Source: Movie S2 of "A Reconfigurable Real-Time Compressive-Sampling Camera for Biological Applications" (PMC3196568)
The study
The authors build a camera around a 64×64 pixel, randomly addressable CMOS sensor. It can read a chosen region of interest (ROI) at high speed while scanning the whole field slowly, and they try it on live Daphnia (water fleas).

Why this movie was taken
It is the slow, whole-field recording of the heart of a live Daphnia in a small chamber, taken alongside a 512-pixel ROI recording at 1572 fps (a separate movie). White light from above, 4× 0.13 NA objective, no dye or fluorescent marker; no drug treatment is mentioned. Single greyscale panel, 64×64 pixels. The frames appear to be differential images: each is the previous frame subtracted from the current one, so brightness reports change in intensity, not anatomy, and unchanging areas are dark. Each frame is built row by row, one row per ROI reading. Captured at about 24.5 fps (about 41 ms per frame), for playback at 25 fps; the file seems to hold each image about twice. No clock or scale bar.

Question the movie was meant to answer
What heart movement can be seen in the full field at this frame rate, and where in the field is it?

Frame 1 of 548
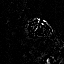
The heart of a water flea is a small, single-chambered muscular sac, lying dorsally behind the head within a blood-filled pericardial sinus. In Daphnia generally, its striated muscle wall squeezes haemolymph forward into an open circulation; as the wall relaxes, haemolymph re-enters through paired slits, the ostia. The adult beat is considered myogenic, with nerves adjusting its rate, and several beats per second are typical, so a 41 ms frame would catch only a handful of phases per cycle. The recording asks where this wall moves and how much of the cycle survives at that rate.

Here the heart is already in motion: a domed outline about a third of the field across stands out from an almost unchanging surround, as expected of a wall shifting against still tissue. Change is strongest at the apex and along one flank. Shorter streaks inside are probably wall folds, muscle bands or the near and far walls superimposed. A separate patch at the field's edge also moves, perhaps limbs or gut, though its identity is uncertain. One difference image cannot distinguish contraction from filling, and because rows are read in succession, different parts of the heart are caught at slightly different phases.

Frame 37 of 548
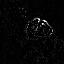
The heart beats about 5.5 times per second: its wall completes eight full cycles in this 1.5 s, and the same phase comes back after two beats, 0.37 s. The images mark only places that have just brightened, so each contour shows where the wall has newly arrived, which reveals the order of the strokes.

In each beat the sac contracts first. Strong contours appear on both flanks and move inward while the base closes in, and then the wall almost vanishes at its small, contracted position. The sac next refills: two lobes beside a notch at the apex push outward, as now, and the movement fades to a faint, wide outline at full relaxation. A faster recording taken alongside this one gives roughly 70 ms for contraction, 65 ms for refilling and a pause of about 40 ms before the next beat.

Faint lines beside the heart brighten with each contraction, so tissue or haemolymph there is moved by the beat. The edge patch was active only in the first few views and then calmed while the heart continued, so that burst was not driven by the heartbeat.

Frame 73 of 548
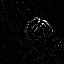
The heart keeps its rhythm through another eight beats in 1.5 s, still about 5.5 per second, so its pacemaker is steady. It is again refilling, with both lobes beside the notch pushing outward. The apex looks more pointed than 1.5 s ago because the stroke is caught slightly later, with the wall further out, not because the muscle has changed shape.

Two faint parallel lines leading away from the heart brighten once per beat, towards the end of each contraction, and are weak while the sac refills. That timing fits the walls of a haemolymph space, or tissue beside it, being drawn as the heart shrinks.

Isolated compact specks lie along these lines and above the dome, and almost none appear on the other side of the heart, so they are not sensor noise. They are probably haemocytes carried in haemolymph; the few that can be followed move towards the heart.

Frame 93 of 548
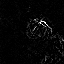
The heart is now contracting: contours run inward along one flank most strongly, with the base and inner streak drawn in too, after about four and a half regular beats in 0.8 s. The views in which the wall nearly vanishes come at its two turnarounds, relaxed before contraction and contracted before refilling, and they recur in every beat. The rhythm has not shifted.

The main new event is outside the heart. Tissue at the field's edge moves vigorously for most of this interval, from about 3.0 to 3.7 s, in repeated irregular jerks that reach up beside the heart's flank. The heartbeat keeps its timing and strength throughout, so this tissue has its own drive. The gut or limbs are likely, since both lie close to the heart in a water flea, but the patch cannot be identified here.

The parallel lines are absent at this early point of contraction and appear later in the same stroke, as in earlier beats.

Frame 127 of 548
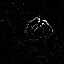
The heart pumps through seven and a half more beats in 1.4 s and is now refilling, its two lobes moving outward on either side of the notch. The base moves little in this stroke but closed in strongly during each contraction, so it is not fixed. The flank that was quiet in the last view also moves fully later in contraction.

Small bright bodies, probably haemocytes, can be followed for several views as they travel beside the parallel lines towards the heart and on over its dome. They cover roughly two heart widths per second, with shorter steps while the wall rests and longer ones once it contracts. The space above the heart therefore appears to carry haemolymph back towards it. In *Daphnia*, returning haemolymph re-enters the heart through ostia [PMC7552287], though entry is not visible here.

The parallel lines again brighten late in every contraction. The edge patch flares briefly near 4.2 s and then falls quiet without any change in the heart.

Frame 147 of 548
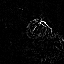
The heart is contracting again after about four and a half beats in 0.8 s. The sac now shows a small rounded outline that includes the base, and one flank is the most conspicuous, because the wall is squeezing inward on all sides at once.

Both kinds of turnaround are clear in this stretch. The wall fades twice at a smaller, inner position when contraction ends, and several times at a wide outline when the sac is full. The beat therefore alternates regularly between the two, at about 5.5 per second, and returns to nearly the same view every 0.37 s.

The parallel lines follow each contraction and are weak during refilling. Tissue beside the flank and just beyond the base also moves with the beat, mainly during contraction, so the heart probably tugs on it. The patch at the field's edge shows no burst of its own in this interval.

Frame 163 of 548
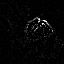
The heart has completed three and a half beats in 0.65 s and is now refilling, with both lobes beside the notch moving strongly outward. Its near-vanishing moments still alternate between the contracted and relaxed turnarounds, about half a beat apart, so about 5.5 beats per second accounts for them. That rate, roughly 330 per minute, is ordinary for *Daphnia*: *D. magna* has been measured at 264 per minute at 15 °C and 546 at 35 °C [PMC7552287].

The base is quiet in this stroke but moved clearly in each contraction, so it takes part in squeezing. Tissue beyond the base moves in the same contractions and rests between them, as expected if the heart pulls on its surroundings. The patch at the field's edge has no burst of its own here, so what little it does may be the same beat-linked pull.

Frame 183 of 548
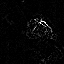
The heart is contracting once more after nearly four and a half beats in 0.8 s. One flank and the inner oblique streak move strongly, while the opposite flank becomes prominent only a little later in the stroke. The wide, faint outline that precedes each contraction is the relaxed heart, and the weak inner arc is the fully contracted one.

The oblique streak moves in both strokes and weakens near the turnarounds, so it shifts with the wall. It could be a muscle band, a fold or the lip of an ostium; its movement alone cannot say which.

Near the end, at about 7.3 s, tissue at the field's edge and beside the heart's flank makes one abrupt movement. The heart passes through it without a missed or weakened beat. The parallel lines have kept brightening late in each contraction and are absent at this earlier point.

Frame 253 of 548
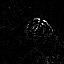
The heart beats on regularly for more than fifteen cycles in 2.9 s, at about 5.45 per second, and is now refilling with both lobes pushing outward. Its wall movement stays as strong as before, and successive contractions and refillings look almost the same.

The surrounding tissue changes more than the heart. After the abrupt movement at 7.3 s, the strip of tissue beside one flank, which normally jerks with each beat, is nearly silent for about 1 s. It resumes at about 8.4 s together with a new burst at the field's edge and a shift of long lines on the opposite side of the heart. The heart's own strokes are undiminished meanwhile, so this tissue probably moved out of the heart's reach or out of view and then back, perhaps with the gut or a limb. Further bursts follow near 9.7 s and again now. The parallel lines keep brightening with each contraction, so that link survives the surrounding movement.

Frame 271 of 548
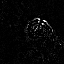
The heart makes four complete beats in 0.73 s and is again caught refilling, its notched apex moving outward. In every beat, inward contours on both flanks give way to a weak, contracted turnaround, then the lobes push out, and the wall fades at its wide, relaxed position.

The paired contours keep nearly the same spacing whether the wall is moving in or out, so the gap is not the length of a stroke. They more likely mark two edges that travel together, such as the outer and inner faces of the muscular wall or a fold just inside it. The wall itself travels about an eighth of the heart's width on each flank.

The parallel lines brighten with each contraction. The oblique streak weakens at the turnarounds and is strong again now, as expected of a structure carried by the wall. The edge patch settles after its last burst and leaves the rhythm unchanged.

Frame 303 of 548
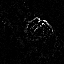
The heart completes seven beats in 1.3 s, again about 5.4 to 5.5 per second, and is refilling now at a slightly later point than in the last view. That is why the apex looks more pointed and the link across the notch is drawn tight: the lobes have moved further out.

Each contraction still begins with one flank showing most clearly and then both. The parallel lines reach their brightest late in that stroke and drop back during refilling, beat after beat. Specks beside them again move towards the heart, consistent with haemolymph returning there.

The edge patch makes no burst of its own in this interval. Its remaining faint movement rises and falls with the beat, so the heart probably transmits a little motion to that tissue, on top of which the larger irregular bursts occur separately.

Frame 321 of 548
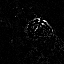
The heart makes four more near-identical beats in 0.73 s and is refilling, its two lobes moving outward. The apex is rounder and the notch more open than in the last view because this beat is caught a little earlier in the stroke. The muscle has not weakened, since the inward and outward movements keep their strength.

Several small bright bodies, probably haemocytes, drift towards the heart beside the parallel lines and approach its dome over consecutive views. All those that can be followed move the same way, so the space there carries a one-way stream even though the heart's wall moves back and forth.

The parallel lines brighten late in each contraction and fade in both turnarounds. The oblique streak moves in both strokes and quiets when the wall slows, so it appears to be carried by the wall. The edge patch stays calm.

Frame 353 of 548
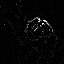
The heart completes seven more beats in 1.3 s and is refilling, with the pointed apex and tight notch of a later point in the outward stroke. The repeat is exact because the interval holds a nearly whole number of beats.

During contraction one flank seems to move before the other. This need not mean that one side of the muscle lags. In the faster recording of the same heart, both flanks begin to contract within about a millisecond of each other, and here both travel inward by a similar distance, roughly an eighth of the heart's width. The brighter flank probably just has a sharper optical edge. The notched apex and oblique streak start only slightly earlier, by a few milliseconds, so the wall contracts almost as a unit.

The parallel lines peak late in each contraction. Specks beside them continue to move towards the heart, and the edge patch shows no burst of its own.

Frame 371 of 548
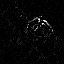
The heart makes almost four beats in 0.73 s and is refilling with undiminished strength. Its rate is now about 5.4 per second, very slightly below the 5.47 of the opening seconds. The repeat every two beats therefore slips a little: the notch opens and the oblique streak bends because each later view catches a slightly earlier point of the stroke. Such a small change is compatible with a steady myogenic pacemaker, and its cause, whether temperature, light or nervous input, is not visible.

The full sequence is still contraction with inward contours on both flanks, a contracted turnaround, outward movement of the lobes and a wide, faint relaxed outline. The parallel lines accompany each contraction, and the tissue at the edge remains calm apart from its faint beat-linked motion.

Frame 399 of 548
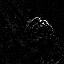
The heart beats six times in 1.1 s through a bout of movement in the surrounding body. It is now late in refilling, with the lobes far out and the wall about to reach its relaxed position. Contraction and refilling have alternated throughout, with turnarounds between them as before.

The new event is outside the heart. Long lines on the far side of the parallel lines shift twice, near 15.2 and 16.0 s, and the patch at the field's edge makes separate bursts between 15.6 and 16.2 s. Because tissue on both sides moves within the same second, a wider shift of the gut or body is a reasonable guess, though no organ can be identified. The heart's rhythm and stroke show no response.

The parallel lines nearer the heart continue to brighten late in each contraction, and more strongly than usual, probably because body movement adds to the pull of the beat.

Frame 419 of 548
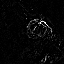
The heart is contracting after about four and a half beats in 0.8 s: the small, rounded outline with its base closed in is the squeezing sac, and one flank is the most conspicuous. The wall has passed through wide relaxed and smaller contracted turnarounds in turn, and the rate remains near 5.4 per second.

The bout of body movement continues. The far-side lines move until about 16.6 s. At about 16.7 s tissue along the field's edge and beside the flank jerks strongly, after which the strip beside the flank is much quieter than usual even though the heart beats at close to its normal strength. The same sequence of a jerk and then silence occurred near 7.3 s. This suggests that the tissue is shifted out of the heart's reach, perhaps by a gut contraction or a limb, and that its usual motion is passively driven by the beat.

The parallel lines keep appearing late in contraction.

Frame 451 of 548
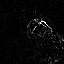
The heart returns to almost exactly the same point of contraction after seven whole beats in 1.3 s, which gives about 5.4 per second. One flank is again most conspicuous and the base is closing in. Between the two views the sac has contracted, refilled with both lobes pushing outward and rested at its wide outline seven times.

A small crescent at the notch brightens just as each relaxed pause ends, before the rest of the wall moves strongly. The faster recording likewise shows the apex starting a few milliseconds ahead of the flanks. Contraction may begin there, or the crescent may be an ostial lip closing as pressure rises; the images do not separate these.

The strip beside the flank regains its beat-linked motion early in this interval. Bursts at the field's edge continue irregularly until about 18.1 s, without affecting the heart. Specks above the dome still travel towards and over the heart, and the parallel lines come and go with each contraction.

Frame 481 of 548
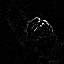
The heart makes six and a half beats in 1.2 s and is now refilling, its two lobes moving outward beside an open notch. Views spaced further apart than a beat can suggest a slow drift from one stroke to the other, but every beat runs the full course from contraction to refilling.

The turnarounds are brief. A faint view means that the wall lies at nearly the same place as 41 ms earlier, which happens both at the relaxed pause and where contraction gives way to refilling. The longer true rest is at the relaxed position.

The edge patch has gone quiet after its bout, while the heart is unchanged, which again separates the two. The parallel lines peak towards the end of each contraction. Specks beside them still move towards the heart, as though each squeeze helps to draw haemolymph back into the space around it. In an open circulation with a confined pericardial space that would be expected, but pressure is not measured here.

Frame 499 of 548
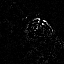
The heart completes nearly four beats in 0.73 s, about 5.35 per second, and is refilling again. The notch looks more open and the streak broken because this view falls slightly earlier in the outward stroke than the last, as the beat has become a little slower.

During each contraction a faint outline appears outside the strong paired contours and beyond the relaxed position of the wall. It shifts inward with them. It may be the pericardial lining being drawn in as the heart shrinks, or an optical fringe that follows the outer wall, so its identity is uncertain.

The parallel lines brighten in the same part of the beat, which fits a common cause: tissue and haemolymph around the heart move in as the sac empties. Tissue beyond the base follows the beat as well and quiets at both turnarounds. The edge patch makes no burst.

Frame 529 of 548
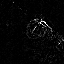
The heart makes six and a half beats in 1.2 s and is contracting now: the small, rounded sac has its base drawn in, one flank is conspicuous and the oblique streak is long and strong. This is the squeezing phase, while the wide, pointed outline seen at other moments is the relaxed heart before its next beat.

The oblique streak moves in both strokes but in contraction it starts with, or slightly ahead of, the flanks. A muscle band pulling inward would do this, and so might an ostial lip; the images do not decide.

The strip of tissue beside the flank moves in step with the heart, mostly in contraction. What looks like a flare there now is this regular beat-linked tug and not a separate burst, since the bottom edge of the field has been quiet throughout. The parallel lines come slightly later in the stroke.

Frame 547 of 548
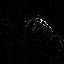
The heart ends the recording at the start of a contraction: the crescent at the notch and one flank move first, while the opposite shoulder still lies near its relaxed position and the base has not yet drawn in. It has made nearly four more beats in 0.73 s.

Over the whole 22 s the heart has beaten about 121 times. Its rate has eased by only about 2%, from 5.47 to 5.34 per second, and the amount of wall movement per beat has not declined. A pacemaker this regular fits an animal in which nothing obvious disturbs the heart, even during bouts of body movement.

The parallel lines have brightened late in each contraction to the end. Tissue at the edge shows only its small beat-linked motion here, so the larger irregular bursts seen earlier were a separate activity. Few specks can be followed in this last stretch, but those that can still move towards the heart.

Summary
A *Daphnia* heart is a single myogenic sac that pumps haemolymph into an open circulation and refills through ostia [PMC7552287]. Here it beats about 121 times in 22 s, at 5.4 per second, roughly 325 per minute. That is within published *D. magna* rates of 264 per minute at 15 °C and 546 at 35 °C [PMC7552287]. The rate eases by about 2%, from 5.47 to 5.34 per second, and wall movement does not weaken.

Each beat has a clear order. The wall contracts, with contours moving inward on both flanks and the base closing in (frames 147, 419, 451 and 529). It then refills, with two lobes pushing outward beside an apical notch (frames 37, 127, 303 and 481), and rests at a faint, wide outline (frames 7 and 16). A faster recording of the same heart gives roughly 70 ms for contraction, 65 ms for refilling and 40 ms of rest.

Small bright bodies, probably haemocytes, travel beside two parallel lines towards the heart at about two heart widths per second (frames 113 to 118). Tissue at the field's edge moves in irregular bouts near 3 to 4, 7 to 10 and 15 to 18 s without changing the heartbeat.

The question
The full field shows both strokes of the beat. The movement lies in a domed sac just above the field's centre, about 40% of the field wide. It is strongest at the notched apex and along one flank, with the opposite flank, base and an inner streak also moving. Each flank travels about an eighth of the heart's width.

At 24.5 fps there are about 4.5 views per beat. That is enough for the rate and, when many beats are combined, for the order of the strokes. It is too coarse to follow one stroke or to show whether the two flanks start together. The fast recording confirms the rate, with 5.5 beats per second, and rules out the faster rate that sparse sampling would otherwise allow.

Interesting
First, haemocyte-like specks all move towards the heart, and the parallel lines brighten late in each contraction. Each squeeze may help to draw haemolymph into the space around the heart. I am confident of the direction, but less so of the cause; steps seem longest around the end of contraction, from few tracks. Fast raw imaging of many haemocytes, sorted by heart phase, would test it.

Second, the notch and inner streak begin to move a few milliseconds before the flanks in the fast recording. They could be ostial lips closing or muscle bands shortening first; confidence in either identity is low. Higher magnification with tracer particles would show whether they open during refilling.

Third, tissue beside one flank normally jerks with the beat but falls nearly silent for about 1 s after an abrupt movement (frames 183 to 207), while the heart is unchanged. It weakens again after another jerk (frames 412 to 421). Passive tugging by the heart, interrupted when gut or limbs shift, is a likely explanation, with moderate confidence. Wider raw imaging of heart, gut and limbs together would identify the tissue.

